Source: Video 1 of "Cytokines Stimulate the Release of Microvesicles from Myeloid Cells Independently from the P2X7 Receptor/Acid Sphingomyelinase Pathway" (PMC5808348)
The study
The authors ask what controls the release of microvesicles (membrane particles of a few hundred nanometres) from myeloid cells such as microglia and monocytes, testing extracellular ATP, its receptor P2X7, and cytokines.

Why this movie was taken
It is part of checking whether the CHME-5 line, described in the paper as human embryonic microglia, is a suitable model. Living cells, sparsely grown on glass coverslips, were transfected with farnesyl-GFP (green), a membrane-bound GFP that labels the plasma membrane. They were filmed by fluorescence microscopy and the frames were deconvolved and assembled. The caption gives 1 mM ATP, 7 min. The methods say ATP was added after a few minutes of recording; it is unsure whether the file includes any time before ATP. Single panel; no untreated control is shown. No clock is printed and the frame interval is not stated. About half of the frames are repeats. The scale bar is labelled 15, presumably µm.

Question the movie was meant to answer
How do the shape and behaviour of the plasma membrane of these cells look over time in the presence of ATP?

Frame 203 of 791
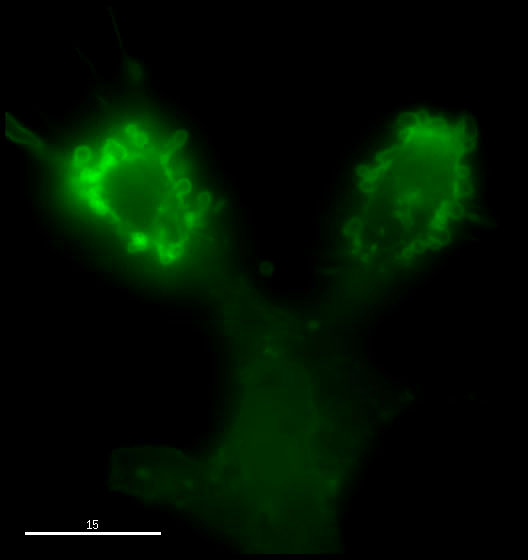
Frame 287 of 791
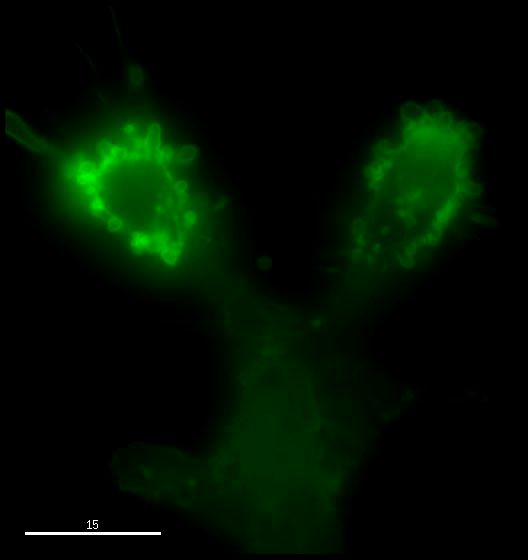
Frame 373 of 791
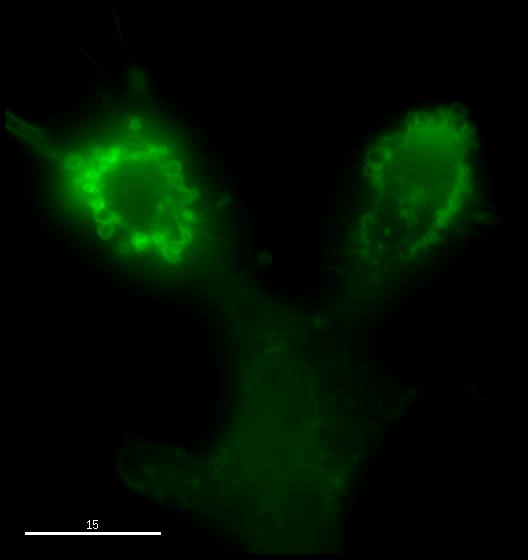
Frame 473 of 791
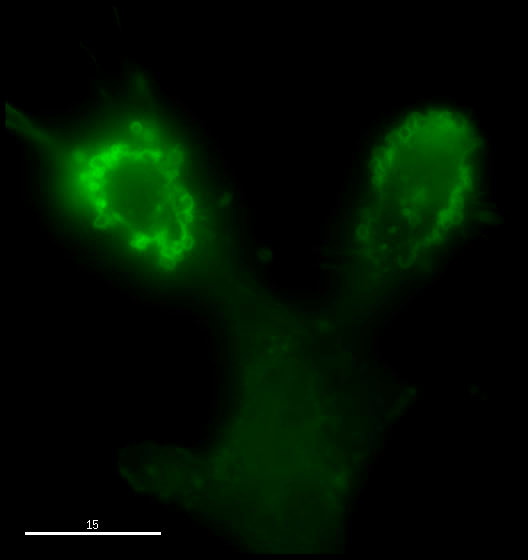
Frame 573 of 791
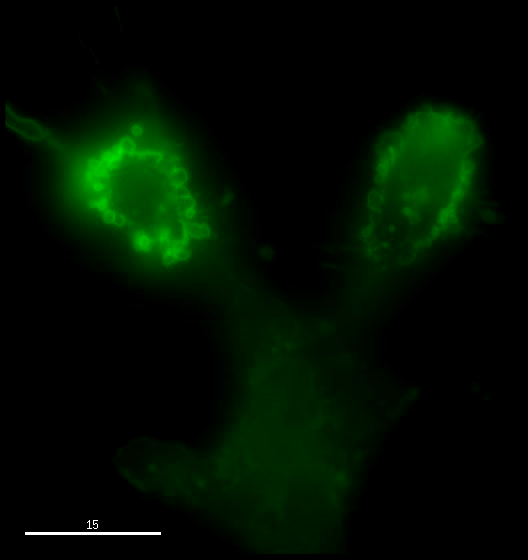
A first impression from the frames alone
The ring loses its hollow look twice, both times around the inflation of a bleb near it, and recovers the first time. Seen: the ring is hollow early, becomes a small blurred dot at about frames 204–339 while the top bleb and then the finger inflate beside it, and is hollow again at about 362–497 when the top rim is smooth. It looks filled again from about 520, when a hazy bulge lies beside it, and stays small through the late top bleb. The notes treat the narrowing as one event just before frame 633, but the earlier reversible episode and the change from about 520 complicate that. Inference: the ring may be mechanically coupled to the rim, so that bleb pressure or a tether tilts or lifts it out of focus. Alternatively it may exchange fluid with the cell through a neck, emptying and refilling. The first is simpler. The second would mean that an apparent vesicle is still continuous with the cytoplasm. The late state does not recover before the file ends.

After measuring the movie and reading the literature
Blebbing cell's outlying ring narrows and reopens
In one movie of an ATP-treated cell, one small membrane ring just outside the cell narrows to a dot three times and reopens once fully and once partly, without following the swelling of nearby blebs; the cause cannot be told from this movie.

First, the limits. This is one ring, in one cell, in one movie, with no untreated control, no z-stack and no dye for the cell interior. The tests that would separate tilt, height change and fluid exchange cannot be run. One test I could run went against my own earlier reading.

What is seen: the ring lies just beyond the upper rim of the left cell. Over about 68 distinct images it starts hollow, becomes a dot at frames 233–329, is hollow again at 401–497, collapses in one image step at 521, partly reopens at 557–581 and stays a small dot from 605. That is three collapses, one full recovery and one partial recovery, which the first reader missed.

What is not seen is a link to bleb inflation. Of six rises in nearby bleb signal, one came with shrinkage; in two of three collapses the bleb signal was falling. Over the whole series there is no correlation. The first collapse did deepen with a bleb touching the ring, so contact could have contributed there, although filling had begun earlier.

I had said that size follows the ring's displacement. I withdraw it. The centre moves with size, but the far edge does not; the cell-facing edge does most of the moving. The same height occurs with both dot and ring. The pattern therefore shows a change of apparent shape, not a demonstrated pull.

Why does it change? A rigid sphere leaving focus should, in simulation, lose about half its peak brightness at this size; the observed peak rises by about a quarter. Deconvolution and unknown optics weaken that argument. So does my reference vesicle, which keeps its size but is hardly ever hollow. The left process and the rod covary with the ring, so a wider height or focus change remains open. An arch shape and faint band toward the cell during the first reopening suggest a stalk, but no connection is resolved. I favour turning or partial narrowing of a possibly stalked bud at about 0.40, focus or height at 0.33, and emptying and refilling at 0.17.

The paper's Fig. 2D shows this cell with a ring and later a dot, but the text read describes only motile blebs. Its SEM shows round bodies on thin fibres. The nearest known work I opened, PMC9950420, already describes membrane swellings that grow and shrink back. What is left is a single further example with an unknown cause. It is a reason to test this ring's continuity with the cell before calling it shed.

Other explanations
1. Change of height or focus of a rigid sphere, about 0.33. For: one plane only. My reference vesicle keeps its radius (5.8–7.0 px, CV 7%) but is itself almost never hollow (centre/peak 0.88–1.0), so it is a weak focus control. The left process's width (detrended -0.47, shift p 0.00) and the rod's brightness (0.32, p 0.00) do covary with ring size, so a wider change of height or focus is possible. Against: simulated spheres reduced to ~0.7 size by defocus lose about half their peak and intensity, while the observed peak rises to 1.21–1.26 and I stays 0.74–0.77. Optics unknown and deconvolution nonlinear, so this is not a refutation.
2. Real emptying and refilling through a neck, about 0.17. For: signal falls less than size and peak rises. Against: no volume marker, no resolved neck; full membrane conservation predicts a peak near 1.8, not 1.2.
3. Pressure from neighbouring blebs, about 0.07. For: contact during the deep part of the first collapse. Against: 1 of 6 bleb rises, 2 of 3 collapses with falling bleb signal.
4. Overlap or identity swap, about 0.03. Against: followed through all 68 images.
The late state (I 0.55) may include real membrane loss.

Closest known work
Nearest: PMC9950420 (opened). Membrane swellings on retraction fibres grow and shrink back; on pulled tubes they vanish within about 29–73 s. Same: reversible micrometre-size swelling off the cell body. Differs: NRK cells and membrane tubes, no ATP. Left as new: one ATP-exposed CHME-5 ring that narrows and reopens, with cause unknown.
PMC5684115 (opened): time-lapse of BV2 microglia after BzATP, shed vesicles visible near the cell; no single-vesicle size tracking in the passages read.
PMC6247771 (opened): time-lapse of human microglia; BzATP caused no blebs, P2X7-transfected HEK cells were the positive control.
PMC6391022 (opened): bleb inflation by cytoplasmic inflow in zebrafish germ cells; ordinary blebs.
PMC4632591 (not opened, abstract opening only): blebs expand and contract; rim blebs, model.

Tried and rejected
Size-follows-displacement claim: withdrawn after the edge test. Excluding the 5 largest steps, the centre-step correlation falls to 0.24, p 0.06. Relative to the smoothed path of the reference vesicle its sign reverses (-0.70).
Filling "before the first touching bleb": weakened, since the averaged image called f197 includes frames up to f201 where that bleb first shows; only the onset of filling (f173–185) is earlier.
First tracker lost the ring at f235–320. First reference track mis-seeded; both redone. Regional sharpness used some misplaced boxes. A lag scan reached 0.49, one of 17 lags on a short smooth series, not used. Gaussian axial model drops out-of-focus light; replaced. Stalk excess after f401 is uninterpretable because blebs fill the flanks.

